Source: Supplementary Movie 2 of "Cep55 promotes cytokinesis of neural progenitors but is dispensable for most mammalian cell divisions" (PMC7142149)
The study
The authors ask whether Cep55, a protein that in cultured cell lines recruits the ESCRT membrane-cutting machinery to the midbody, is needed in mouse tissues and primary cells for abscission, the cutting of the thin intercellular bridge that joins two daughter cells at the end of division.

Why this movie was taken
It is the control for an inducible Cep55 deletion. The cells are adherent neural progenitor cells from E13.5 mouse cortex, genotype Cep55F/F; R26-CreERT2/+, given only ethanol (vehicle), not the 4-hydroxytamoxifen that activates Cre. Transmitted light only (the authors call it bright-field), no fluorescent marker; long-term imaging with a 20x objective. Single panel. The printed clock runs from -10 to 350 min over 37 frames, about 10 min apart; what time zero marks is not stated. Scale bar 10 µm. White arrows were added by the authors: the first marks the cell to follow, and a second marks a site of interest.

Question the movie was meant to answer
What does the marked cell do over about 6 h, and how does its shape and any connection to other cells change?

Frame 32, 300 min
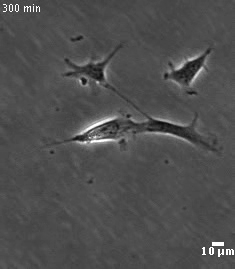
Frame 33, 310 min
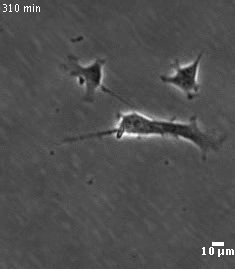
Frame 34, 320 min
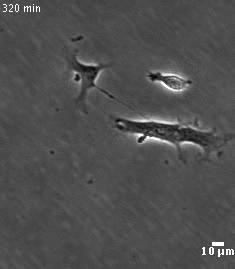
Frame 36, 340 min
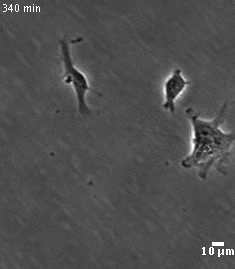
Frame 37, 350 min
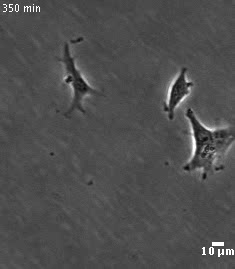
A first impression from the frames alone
The thread may already be free of the sister at 330 min and held only by its end on the substrate. Seen: at 320 min the thread reaches the edge of the merged profile. At 330 min that profile has moved away, and the thread runs straight to a dark end that does not clearly reach any cell, with at most a faint trace beyond. By 340 min only a short stub is left. Inference: loss may have had two steps, first detachment or cutting near the sister at 320-330 min, then release or retraction of an end stuck to the substrate. A straight thread with no visible cell at its end suggests anchorage to the dish or a continuation below the contrast limit. The marked frame might then follow, not precede, the separating event.

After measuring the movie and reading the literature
Daughter-cell thread may be cut or still joined
In the one cell pair filmed, the thread joining two daughter brain progenitor cells seems to end in mid-air in the frame the authors mark as before cutting, but a faint line continues beyond a 6 µm gap, so the movie cannot tell whether it was already cut.

Whether the thread was already cut cannot be decided from this movie: it has no membrane, tubulin or adhesion marker and one frame per 10 min. Everything below concerns one thread in one pair of control neural progenitors.

What is seen. Until 300 min the thread plainly enters the sister. At 310-320 min a neighbour merges with the sister in outline and the phase halo hides the junction. At 330 min the profile has moved off, and the thread runs straight for 43 µm to a dark end about 12 µm from the nearest cell edge. By 340 min only a stub remains. The first reader described this correctly.

Evidence that the end is free. About 6 µm past the dark end carries almost no line signal (1.33, while the visible thread never falls below 6.0), and a synthetic line of less than half the thread's depth would have been detected beside it. Anchored ends do occur in this culture system: in Movie 3 a neighbour's process kept its end at one spot for 9 frames while its cell moved, then vanished without residue. That was not a known bridge.

Evidence that it is not. Beyond the gap a faint line continues within 3.5° of the thread. Before the halo its strength is 7.74, against at most 5.5 on the same pixels in 29 other frames, with chance 0.002-0.01 in cell-free background. No such line follows the anchored end in Movie 3 (4 of 4 frames). Against this line, the test over the first 14 px was not significant, the halo foot alone can give high values, and two off-axis streaks are as strong; I put chance alignment at about one in five.

Weighing. Still joined by a stretch too thin to see: about 45%. Free and anchored, as the first reader proposed: about 35%. Cut inside the gap with both halves still in line: about 15%. Other: 5%. So already cut at 330 min is roughly even odds.

Other movies. None of 5 shows a daughter-to-daughter thread with an anchored free end: in the fibroblast movies the bridge goes between two frames, in the knockout it stays continuous until the cells pull together, and in Movies 15 and 16 no long thread forms.

The paper shows the 330 min frame in Fig. 5g as the bridge; Supplementary Fig. 10 does not address it. Cutting on both midbody flanks and rupture by traction are known. What remains is a possible error of one frame or so in calling separation in one cell. A membrane dye with imaging every 30 s would settle it.

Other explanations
1. The first reader's idea: free of the sister by 330 min, end stuck to the dish, then released (about 35%). For: real gap; in Movie 3 a neighbour's process kept its end within a few pixels of (49,111) in frames 31-39, about 80 min, while its cell moved, was straight and dark-tipped in several of these, and was gone by frame 40 with no residue. So such an end is possible in these cultures, and the lack of a residue in Movie 2 is no evidence against it. Against: the collinear line beyond the end, which Movie 3 lacks; anchorage itself is not measured.
2. Cut within the gap, beside the swelling, with the faint line being the sister's half (about 15%). For: gap with line on both sides. Against: both halves would have to stay straight and aligned, so the cut must be very recent or both parts held.
3. Separated before 310-320 min behind the halo, the rest being a trailing process, or another cause (about 5%). For: junction hidden in frames 33-34. Against: the thread keeps aiming at the profile.
Rivals 1 and 2 together give about 50% for already cut at 330 min.
Video compression could have thinned the faint part; texture in the gap blocks is only slightly below that of neighbours.

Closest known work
Nearest opened: PMC9730121 (review, passages): tense bridges recoil when cut; laser cutting on one side of the midbody is followed by abscission on the other about 25 min later; traction rupture is discussed. Same: stretched bridge, separation in steps. Differs: markers, known cut; no end stuck to the dish in the passages read.
PMC9603694 (review, opened, passages): cutting on both midbody flanks is seen in most cortical neural stem cell divisions. Differs: tissue, marked midbodies.
PMC5823655 (opened, passages): fibroblast bridges ruptured by migration. Differs: fibroblasts first held in suspension.
PMC7142149 (source, opened): calls this thread the bridge before abscission.
PMC7617726 (abstract only): swellings on retraction fibres, a possible look-alike.
Left as new: only a possible anchored cut end in one cell pair, unproven.

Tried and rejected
Ridge over the first 14 px past the end: not significant. Off-axis control contaminated by cell bodies, replaced by a check. Lack of a residue as evidence against anchorage: dropped, because the anchored end in Movie 3 also left none. My first weighting (60% still joined) was lowered after the injection test showed the gap to be real. Tracking the swellings as one midbody: not pursued; identity cannot be held over 10 min steps.

